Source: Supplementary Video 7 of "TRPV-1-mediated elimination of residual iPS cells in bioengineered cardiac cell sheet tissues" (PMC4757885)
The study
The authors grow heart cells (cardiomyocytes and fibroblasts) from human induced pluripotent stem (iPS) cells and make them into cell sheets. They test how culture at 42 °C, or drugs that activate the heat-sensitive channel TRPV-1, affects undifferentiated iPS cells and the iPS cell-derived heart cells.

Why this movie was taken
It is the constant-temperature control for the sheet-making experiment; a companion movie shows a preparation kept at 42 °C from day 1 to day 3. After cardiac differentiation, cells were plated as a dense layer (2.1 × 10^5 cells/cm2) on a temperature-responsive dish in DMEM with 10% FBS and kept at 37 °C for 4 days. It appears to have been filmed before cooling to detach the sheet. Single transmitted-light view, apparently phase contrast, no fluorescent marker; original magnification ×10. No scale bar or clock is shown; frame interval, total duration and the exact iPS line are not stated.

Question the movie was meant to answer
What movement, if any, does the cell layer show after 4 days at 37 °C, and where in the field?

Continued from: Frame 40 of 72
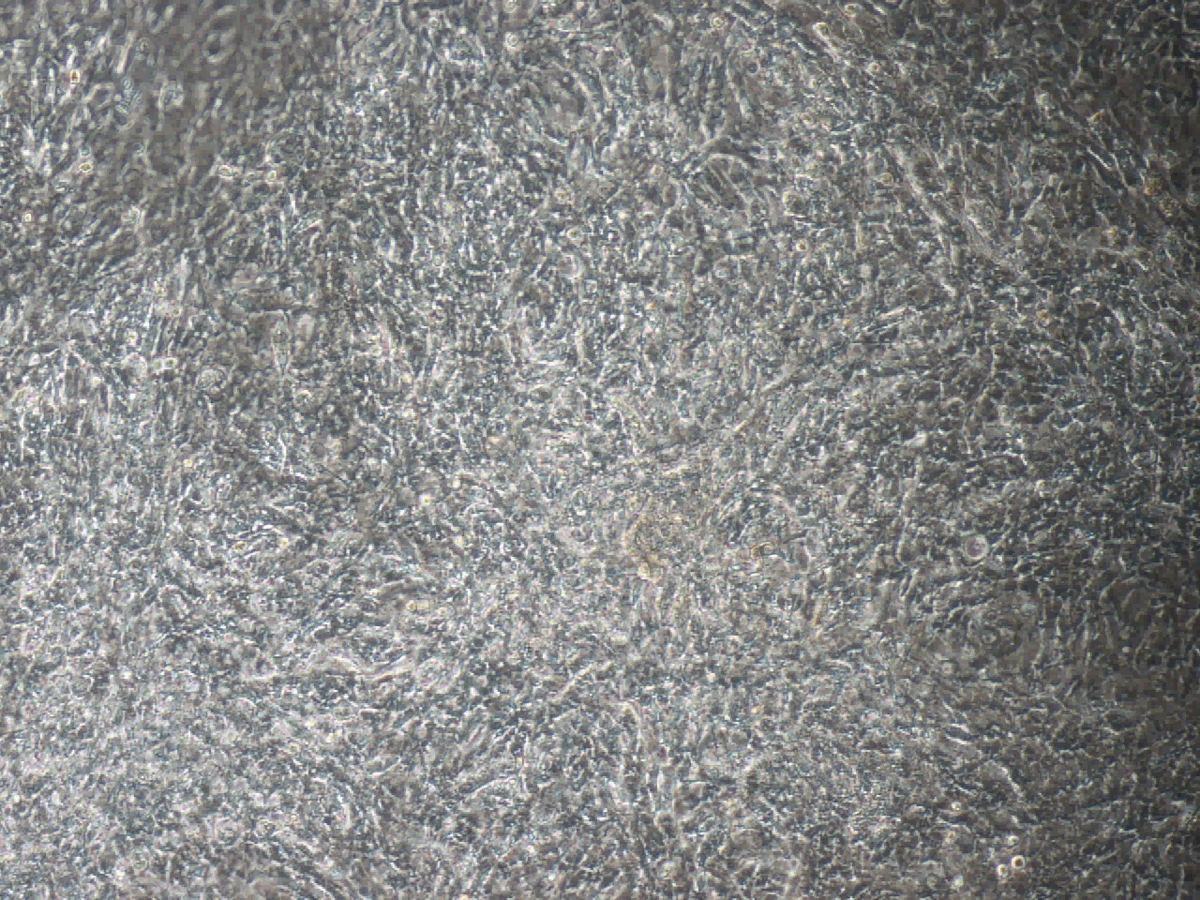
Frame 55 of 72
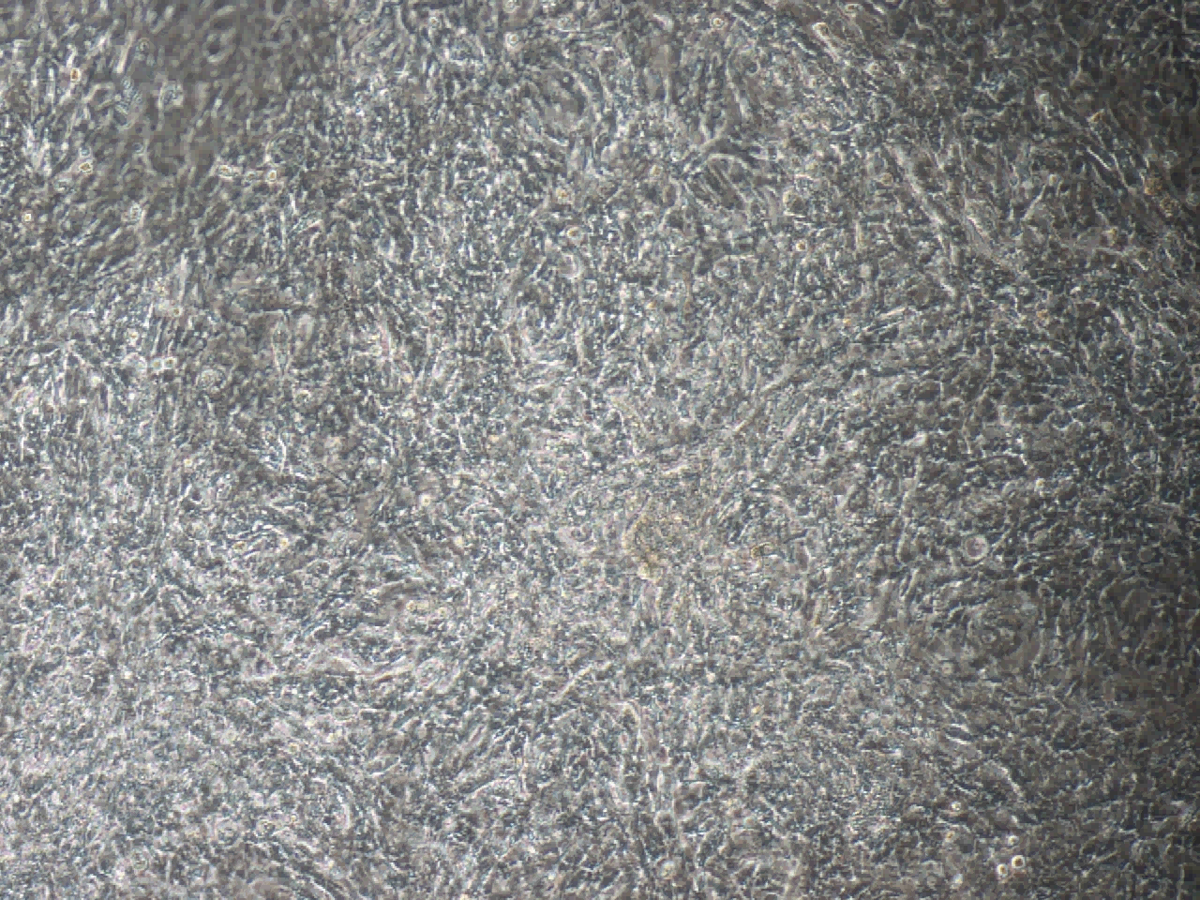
The cardiomyocytes contract four more times, at about frames 43, 46, 50 and 54, and frame 55 catches the layer partway through relaxation. The amount of movement is much as before, so this stretch shows no sign of fatigue, run-down or loss of coupling. The stream beside the paired round bodies, the wavy border and the central granular patch again move in their own fixed directions and come back.

Such constancy means that calcium release, shortening and recovery are being completed each cycle, and that the mechanical links between cells are not slipping. The movement also bears on composition: enough working, coupled cardiomyocytes are present to move much of a well-attached layer. It does not count them, because fibroblasts and other non-beating cells can be carried along.

The slower mechanics stay steady: streams keep their alignment and no edge retracts.

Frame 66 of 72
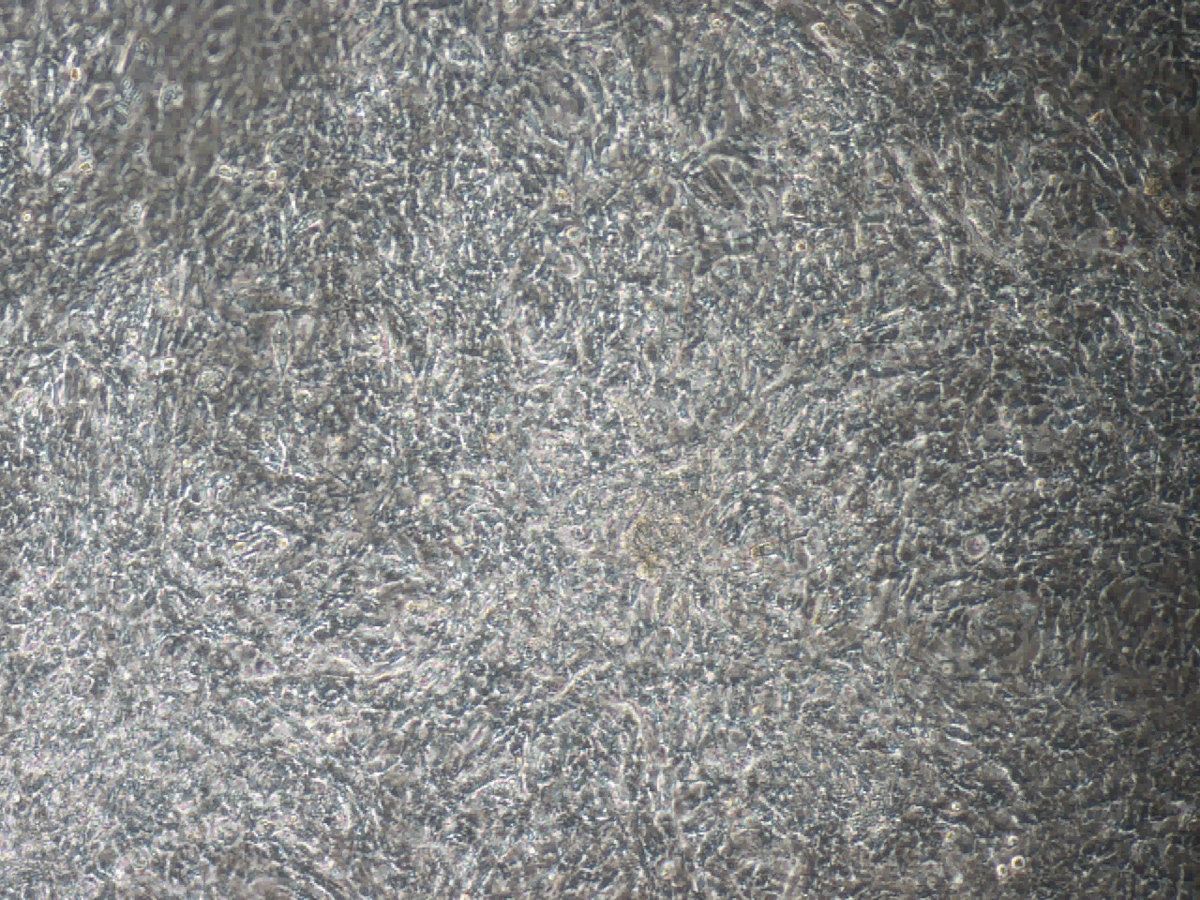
The layer contracts at about frames 58, 61 and 65 and is still largely contracted at frame 66. The paired round bodies and the pale wavy border below them are held displaced along with the stream, while the lower edge of the central granular patch is held in the opposite direction. The repeated landmark movements confirm cells beating in place.

Caught at this phase, the layer shows how attachment shapes a beat: compact areas draw in while the cells around them are stretched, so the layer as a whole does not shrink. The grafted polymer on dishes like this generally stays dehydrated and cell-adhesive at 37 °C, which probably keeps the layer pinned and turns much of the contractile force into local tension. Human iPS cell-derived cardiomyocytes on temperature-responsive surfaces have been reported elsewhere to beat synchronously and periodically before detachment (PMC5965888), in keeping with what is seen here.

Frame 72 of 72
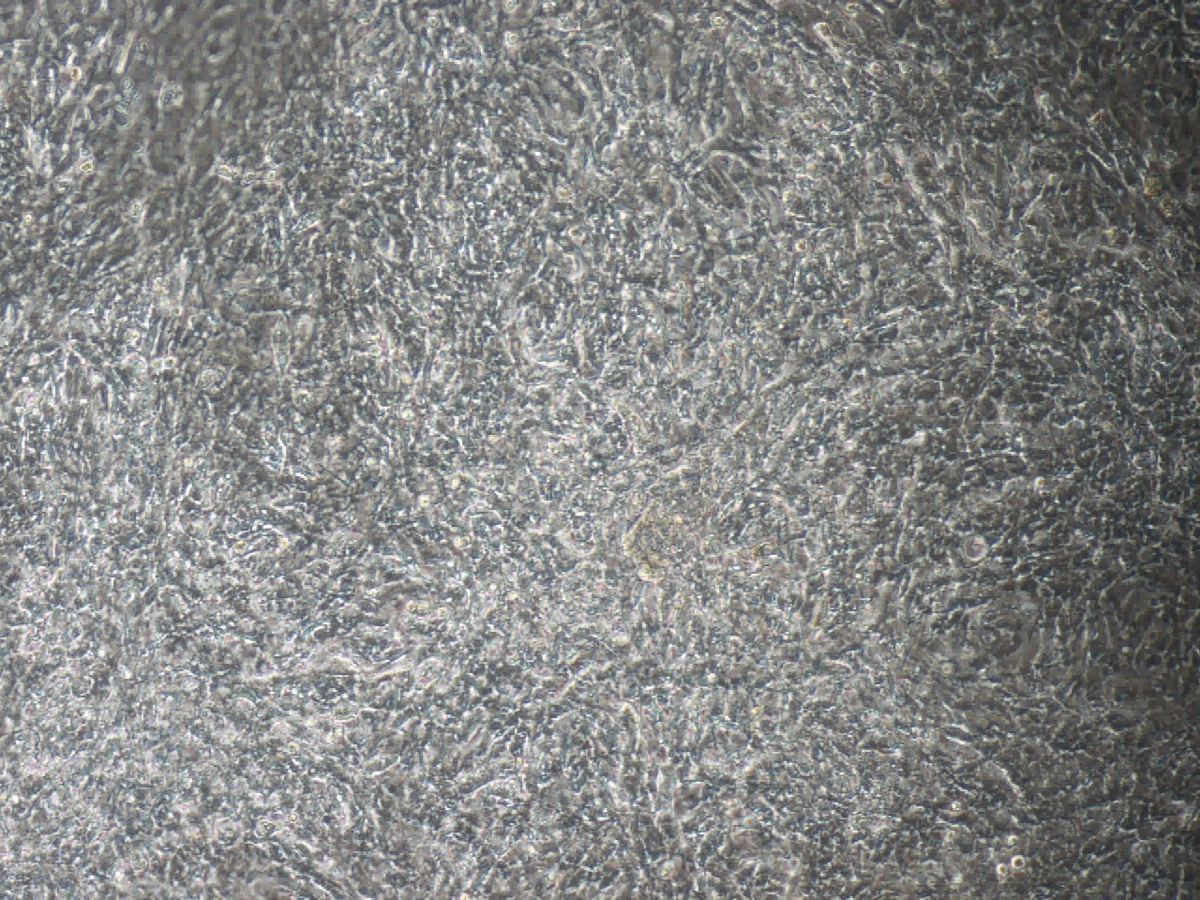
The layer ends the movie still beating. It relaxes after frame 66, contracts once more at about frame 69, and is relaxed and nearly still over the last two frames. The paired round bodies, the wavy border and the lower edge of the central granular patch make the same excursions as before, with no loss of strength.

For this field, the 37 °C control therefore shows rhythmic, nearly synchronous contraction through most of the layer, about 19 beats in 72 frames. The movement is strongest in the stream beside the paired round bodies, the centre, the upper middle and a swirl at the far side; parts of the margin hardly move. Cardiomyocytes must be working and well coupled across these areas, whereas the quiet margins could hold few cardiomyocytes or be pulled equally from opposite sides. Calcium imaging with troponin staining could separate those. Comparing rates with the 42 °C companion would require the frame intervals of both movies.

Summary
Human iPS cell-derived heart cells, confluent after four days at 37 °C, beat rhythmically and almost together throughout the movie. Contraction recurs about every 3.75 frames, 19 times in 72 frames, with little change in strength or spacing. In cardiomyocytes generally, each action potential releases calcium, myosin pulls actin, and the cell recovers as calcium is pumped away; gap junctions spread the excitation.

The movement is easy to miss because it is small: about one pixel in a typical place, and nearly four in the stream beside the paired round bodies. Cells draw together in compact areas, whose surface shrinks by about 3–5%, while areas between are stretched by about 2%. The layer as a whole neither shrinks nor opens gaps, so adhesion to the warm dish and to neighbours withstands the pull.

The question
Answered for presence and place. After 4 days at 37 °C the layer moves rhythmically, and nearly half of it shifts by more than a pixel between relaxed and contracted states. The strongest areas are the stream beside the paired round bodies, a neighbouring marginal patch, the centre, the upper middle and a swirl at the far side; parts of the margin barely move. The same landmarks move out and back at frames 5, 20, 35, 50 and 65. Patches pull in different directions at nearly the same time, so this is not a shaking dish. The brightening and softening at frame 5 is an image disturbance on top of a real beat.

The rate in beats per minute cannot be given, because the frame interval is unknown and fewer than four frames per cycle could disguise a faster rhythm. The movie does not say which cells are cardiomyocytes.

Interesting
Shared timing with a small offset. Over 90% of the areas sampled follow the same rhythm, yet the stream beside the round bodies turns slightly ahead of the centre, by around a tenth of a cycle. Excitation may spread from that side, or the patches may differ in the shape of their contraction. Faster filming with calcium or voltage imaging would test this.

Local foci within a coupled layer. The contracting areas are patchy and separated by stretched or quiet cells. More cardiomyocytes, better alignment, or fewer fibroblasts could explain the strong patches. Troponin, vimentin and connexin 43 staining of the same field, set against a displacement map, could decide.

Comparison with 42 °C. The companion layer also contracts with compact areas drawing in, but about every 11–12 frames, with a clear rest between beats; here there is little rest. This could mean slower beating after 42 °C, a different frame interval, or differences between preparations. One movie of each cannot separate these.

Slow peripheral drift. In an area of blurrier cells a bright cluster creeps one way over roughly the first two-thirds of the movie, and a few round bodies shift the same way while others stay fixed. Loose material drifting is the likeliest explanation, and it is separate from the beat. Gentle washing before filming would test it.

